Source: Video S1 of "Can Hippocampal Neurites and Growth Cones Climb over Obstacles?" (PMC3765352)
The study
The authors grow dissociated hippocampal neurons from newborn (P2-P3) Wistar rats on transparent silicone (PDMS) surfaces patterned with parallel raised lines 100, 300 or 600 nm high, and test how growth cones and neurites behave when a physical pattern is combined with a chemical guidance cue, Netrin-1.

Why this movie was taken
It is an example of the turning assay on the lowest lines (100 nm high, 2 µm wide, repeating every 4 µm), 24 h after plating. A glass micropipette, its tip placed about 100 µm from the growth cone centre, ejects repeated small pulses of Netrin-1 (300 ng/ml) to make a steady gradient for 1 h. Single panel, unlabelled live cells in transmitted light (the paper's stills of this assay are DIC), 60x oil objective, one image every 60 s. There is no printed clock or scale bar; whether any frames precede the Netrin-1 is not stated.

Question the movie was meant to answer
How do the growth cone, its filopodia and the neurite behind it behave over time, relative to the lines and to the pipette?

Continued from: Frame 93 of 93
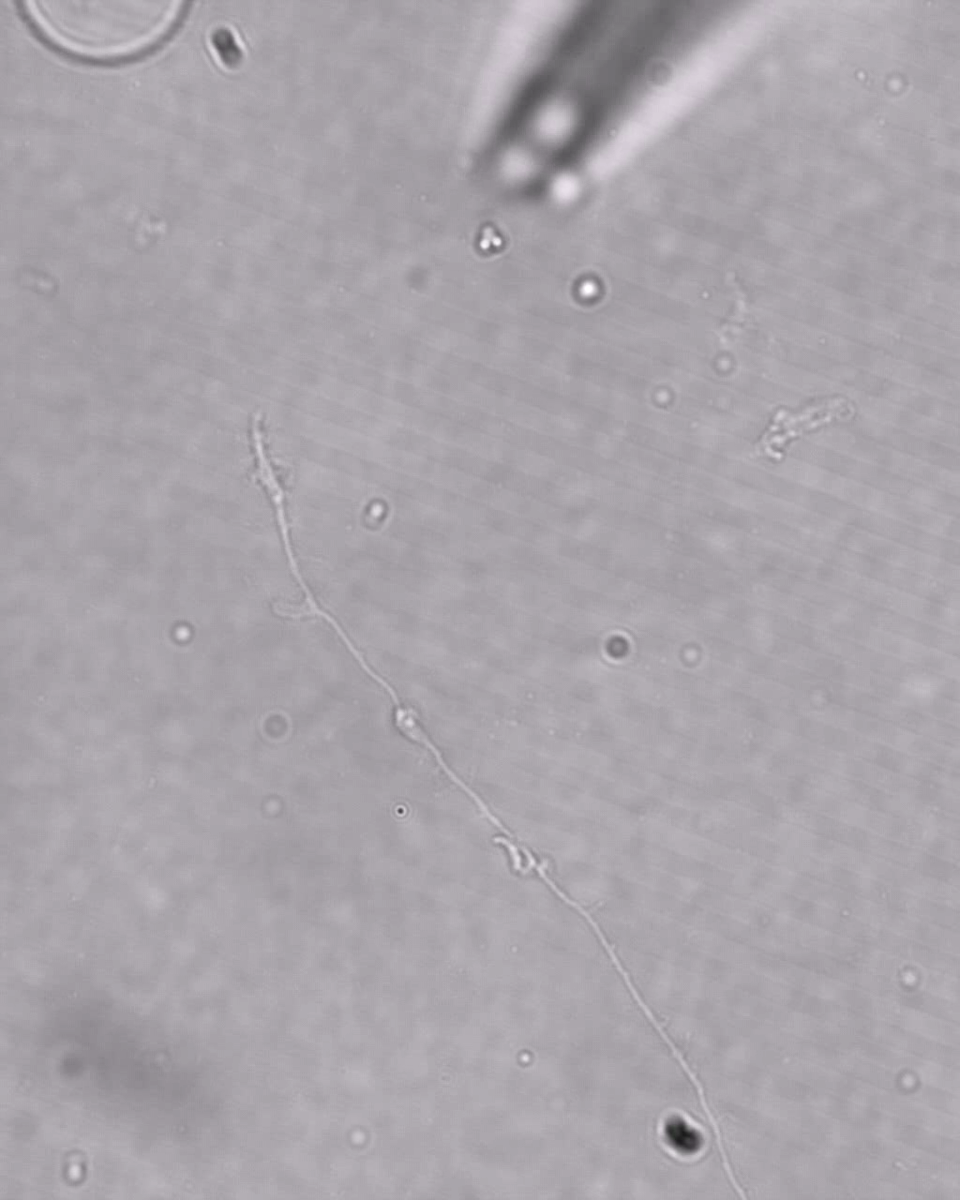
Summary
A growth cone works by clutching and filling: actin protrusions explore, adhesions hold a few of them, and microtubules and organelles probably then fill the held one to form neurite. The file holds 60 different images, because those in frames 17-62 are each shown three times. If they were taken 60 s apart, it covers about one hour, not 92 min. Scaled by the 4 µm ridge repeat, the front advanced about 16 µm, most of it (12-13 µm) by frame 50 (about 26 min). In frames 1-32 (about 20 min) the cone searched, losing filopodia on every side while gaining short steps. It then filled a forward process (frames 32-35) and grew a forked tip (by frame 50), while the neurite took on a bend toward the pipette side that reached 20-25° by frame 56. After that its core made almost no net advance. A 6-7 µm process nearly along the ridges (frame 56, about 28 min) was soon lost, the core fell back and recovered about 5 µm (frames 59-63), and a side process grew at the bend. A hook away from Netrin-1 (frame 90, about 56 min) reversed within two minutes, and the tip probed forward again.

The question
Partly answered. The ridges did not capture the neurite. Filopodia crossed them throughout, and those that lay along them (frames 6 and 56) were lost. The bend increased the crossing angle from about 30° to about 55°. The cone repeatedly probed toward and away from Netrin-1. In the paper's Video S2, a cone on 300 nm lines also regroups its filopodia between images before its drug gradient, so such swings need no Netrin-1. Only the bend lasted (frames 44-93), and it still points about 45° short of the pipette. In other work a Netrin-1 gradient turned hippocampal axons by about 30° on average, on a different substrate (PMC6080949), so the size fits attraction, but it also fits chance. With one cell, no clear pre-Netrin-1 period, no flat or vehicle control and uncertain delivery, the movie cannot decide.

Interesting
1. A side process grows on the outer side of the bend, away from the pipette: about 1 µm at frame 70, 3 µm by frame 77 and 4 µm by frame 90. Its tip then stays fixed while the bend's corner slides away, so it is probably anchored. It arises near where the cone lingered and left flank filopodia (frames 17-41). It could be a young branch. In other work Netrin-1 promotes branching from shaft filopodia (PMC5645936), and hippocampal branches that start as filopodia outlast those from lamellipodia or cone splitting (PMC8714070). I am fairly sure it is living, unsure it is a branch. Test: label actin and microtubules, film longer, and compare without Netrin-1.

2. The tip and hub move separately, with the hub catching up in jumps (2 µm in frames 32-35) or recovering lost ground (5 µm in frames 59-63). This could mean that adhesion must last before microtubules enter. I am fairly sure of the jumps, but unsure of the cause. Test: image microtubule plus ends and adhesion markers, then dampen microtubule dynamics with low-dose drug.

3. A rounded body slides roughly 7 µm back from the cone by frame 32, comes to rest at a kink in the shaft, then creeps forward about 2 µm as the kink straightens. It could be a varicosity, an endocytic packet or surface cargo caught in rearward flow; I cannot choose. Test: membrane and lysosome dyes, or surface beads.

